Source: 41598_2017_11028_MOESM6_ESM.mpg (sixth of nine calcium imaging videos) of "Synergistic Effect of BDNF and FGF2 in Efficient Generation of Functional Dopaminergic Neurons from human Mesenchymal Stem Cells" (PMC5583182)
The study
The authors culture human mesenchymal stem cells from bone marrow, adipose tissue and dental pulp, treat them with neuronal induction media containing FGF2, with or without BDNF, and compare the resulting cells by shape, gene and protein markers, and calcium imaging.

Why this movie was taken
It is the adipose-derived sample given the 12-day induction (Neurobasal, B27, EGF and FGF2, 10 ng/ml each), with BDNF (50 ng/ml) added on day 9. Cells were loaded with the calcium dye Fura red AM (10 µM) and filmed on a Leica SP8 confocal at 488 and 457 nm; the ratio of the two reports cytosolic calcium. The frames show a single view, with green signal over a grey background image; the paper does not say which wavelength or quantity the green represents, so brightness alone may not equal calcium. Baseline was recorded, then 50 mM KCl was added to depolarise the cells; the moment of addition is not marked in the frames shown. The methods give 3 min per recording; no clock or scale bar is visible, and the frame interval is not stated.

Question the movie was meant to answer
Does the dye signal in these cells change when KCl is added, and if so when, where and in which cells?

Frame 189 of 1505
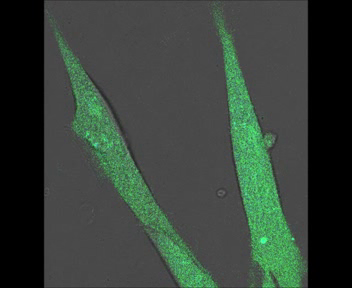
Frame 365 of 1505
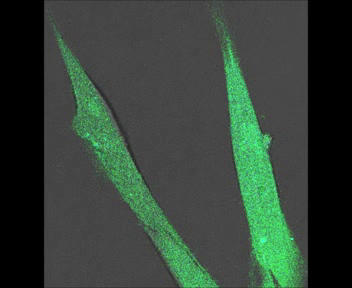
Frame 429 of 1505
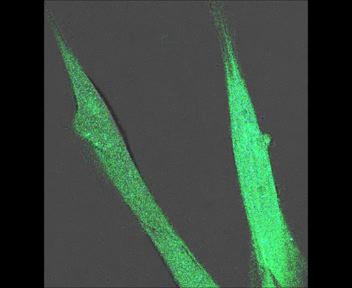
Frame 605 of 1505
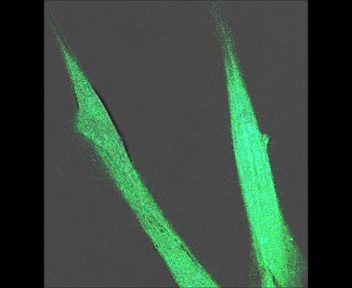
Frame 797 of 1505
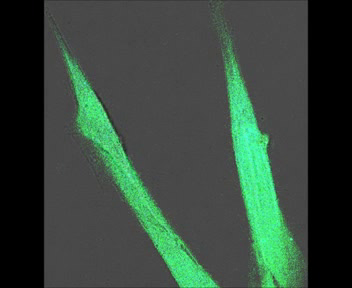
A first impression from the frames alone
Shape change lags the dye rise in each cell, and the lag is longer in the slower cell. Both cells start to brighten near frame 304, but dye withdrawal and narrowing start later. The lag is about 27 frames in the right cell (reshaping about 331-460) and over 100 frames in the left (about 430-800). The left cell is also about three times slower to reach half its rise, so reshaping seems to follow each cell's own signal rather than the shared bath. Inference: a signal that must build up before contraction, such as calcium acting through calmodulin and myosin light-chain kinase, would give this order. Water loss at cell-specific rates could also do it, but brightening and shrinkage should then run nearly together. The onset of narrowing is judged by eye, and a small early narrowing could be missed.

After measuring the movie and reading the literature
Cells brighten first, then edges draw in
After potassium chloride was added, both cells in one movie brightened several image scans before their outlines moved inward; whether the delay is longer in the slower cell cannot be resolved, and nothing here shows that calcium caused the shape change.

The tests that would settle cause (calibrated ratio, cell thickness, osmolality control, contraction inhibitors) cannot be run on these files, and the cross-movie test of order came out mostly against a general rule: dye first in 2 of 6 scoreable regions.

What is seen: two elongated cells were filmed during KCl addition. Fluid exchange shows as a dip in transmitted light at about frames 280-373. Each scan lasts about eight movie frames. Both cells start brightening near frames 282-294 in green, but the right cell reaches half its rise at 364 and the left at 511.

Outlines were tracked in transmitted light, independent of dye brightness. In 2 of 2 cells the edges lag. At 10% of the change the lag behind green is 42 frames (28-67) in the right cell and 67 (53-85) in the left; at 50% it is 46 and 54. The left-minus-right difference is 23 frames (-6 to 50) at 10% and 7 (-21 to 29) at 50%. The first reader's direction is therefore possible at the foot, but unresolved, and 27 versus over 100 frames is not supported. Later edge movement does run at each cell's own speed. Green near display maximum in the right cell and a shared blip near frame 397 distort by-eye timing.

What is untested: mechanism. Green and blue, nearly independent in noise, rise together in both cells, whereas Fura Red channels should diverge with calcium (the extension to 457/488 nm is inference). One uninduced adipose movie also shows remodelling. Against my reading, the authors' ratio for this group rises, displayed blue/green rises too, and total displayed green grows 1.5- to 1.75-fold, too much for simple redistribution. MOESM9 and MOESM8 cell 1 also show dye first. A calcium change is thus not excluded.

I favour thickening, volume change and retraction after the bath exchange (about 60%; inferred), with calcium-driven contraction at about 20%. Stress-fibre-like lines in the right cell leave contraction open, and the earlier protocol of replacing HBSS with KCl solution leaves osmotic change open.

The source text passages, Fig. 6 and supplement text show no reshaping or lag after KCl. The nearest opened paper, PMC4190371, uses the same dye and stimulus with no shape timing found. What remains new is a lag in two cells, of low interest.

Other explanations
(a) Calcium -> MLCK contraction with build-up (about 20%). For: foot lag in 2 of 2 cells; left lag point estimate longer at the foot; Fig. 6 ratio rise; stress-fibre-like lines in the right cell; dye first in MOESM9 and MOESM8 cell 1. Against: both channels rise; green was ~25-40% risen at right edge onset versus ~12% at left; dye not first in 4 of 6 other regions; uninduced cells remodel.
(b) Rho/ROCK contraction from depolarisation or stress (about 15%). For: stress-fibre-like lines and retraction. Against: no inhibitor or actin label; untested.
(c) Focus shift as sole cause (about 5%). For: bath disturbance, shared blip at ~397, left-cell puncta lose contrast after ~450. Against: right-cell puncta stay sharp, the cells change at different speeds, edges shift up to 6 px.
(d) Osmotic change, sign unknown, part of the best explanation: the earlier protocol removed HBSS and added 50 mM KCl solution; the 2017 Methods do not say.
(e) Display clipping: explains some of the right cell's half-time lag, not the foot lag.

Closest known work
Nearest opened paper: PMC4190371, same group, Fura Red at 488/457 and 50 mM KCl on induced BM-MSC; calcium change reported, no shape timing in the passages read. Left as new: only the dye-to-outline lag in two AD-MSC-derived cells.
PMC2667250 (opened): stress-driven cytoplasmic retraction gives MSC a neuron-like shape; rat, chemical inducers, hours.
PMC4383592 (opened): Fura Red channels move oppositely with calcium.
PMC7711227 (opened): KCl review; no match for osmolality or volume.
Not opened, abstract openings only: PMC3653915 (myofibroblast calcium oscillations correlate with contraction), PMC5754453 (motion plus calcium in cardiomyocytes), PMC11959149 (depolarisation-induced smooth-muscle contraction).

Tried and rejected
Area at fixed green threshold: rises first because dim margins cross the threshold. Width at a fraction of row maximum: narrows artificially as the core brightens. Quadratic-hinge onsets and steepest-fluorescence width: unstable. Transmitted-light projection onset: lifted by line noise, so used only for half-times here, and is the weak point of the cross-movie test. Global registration: apparent 12 px drift is a cell-edge effect, since fixed puncta do not move. My first draft called the two lags the same and said MOESM8 was only mixed with dye loss; a check corrected both.

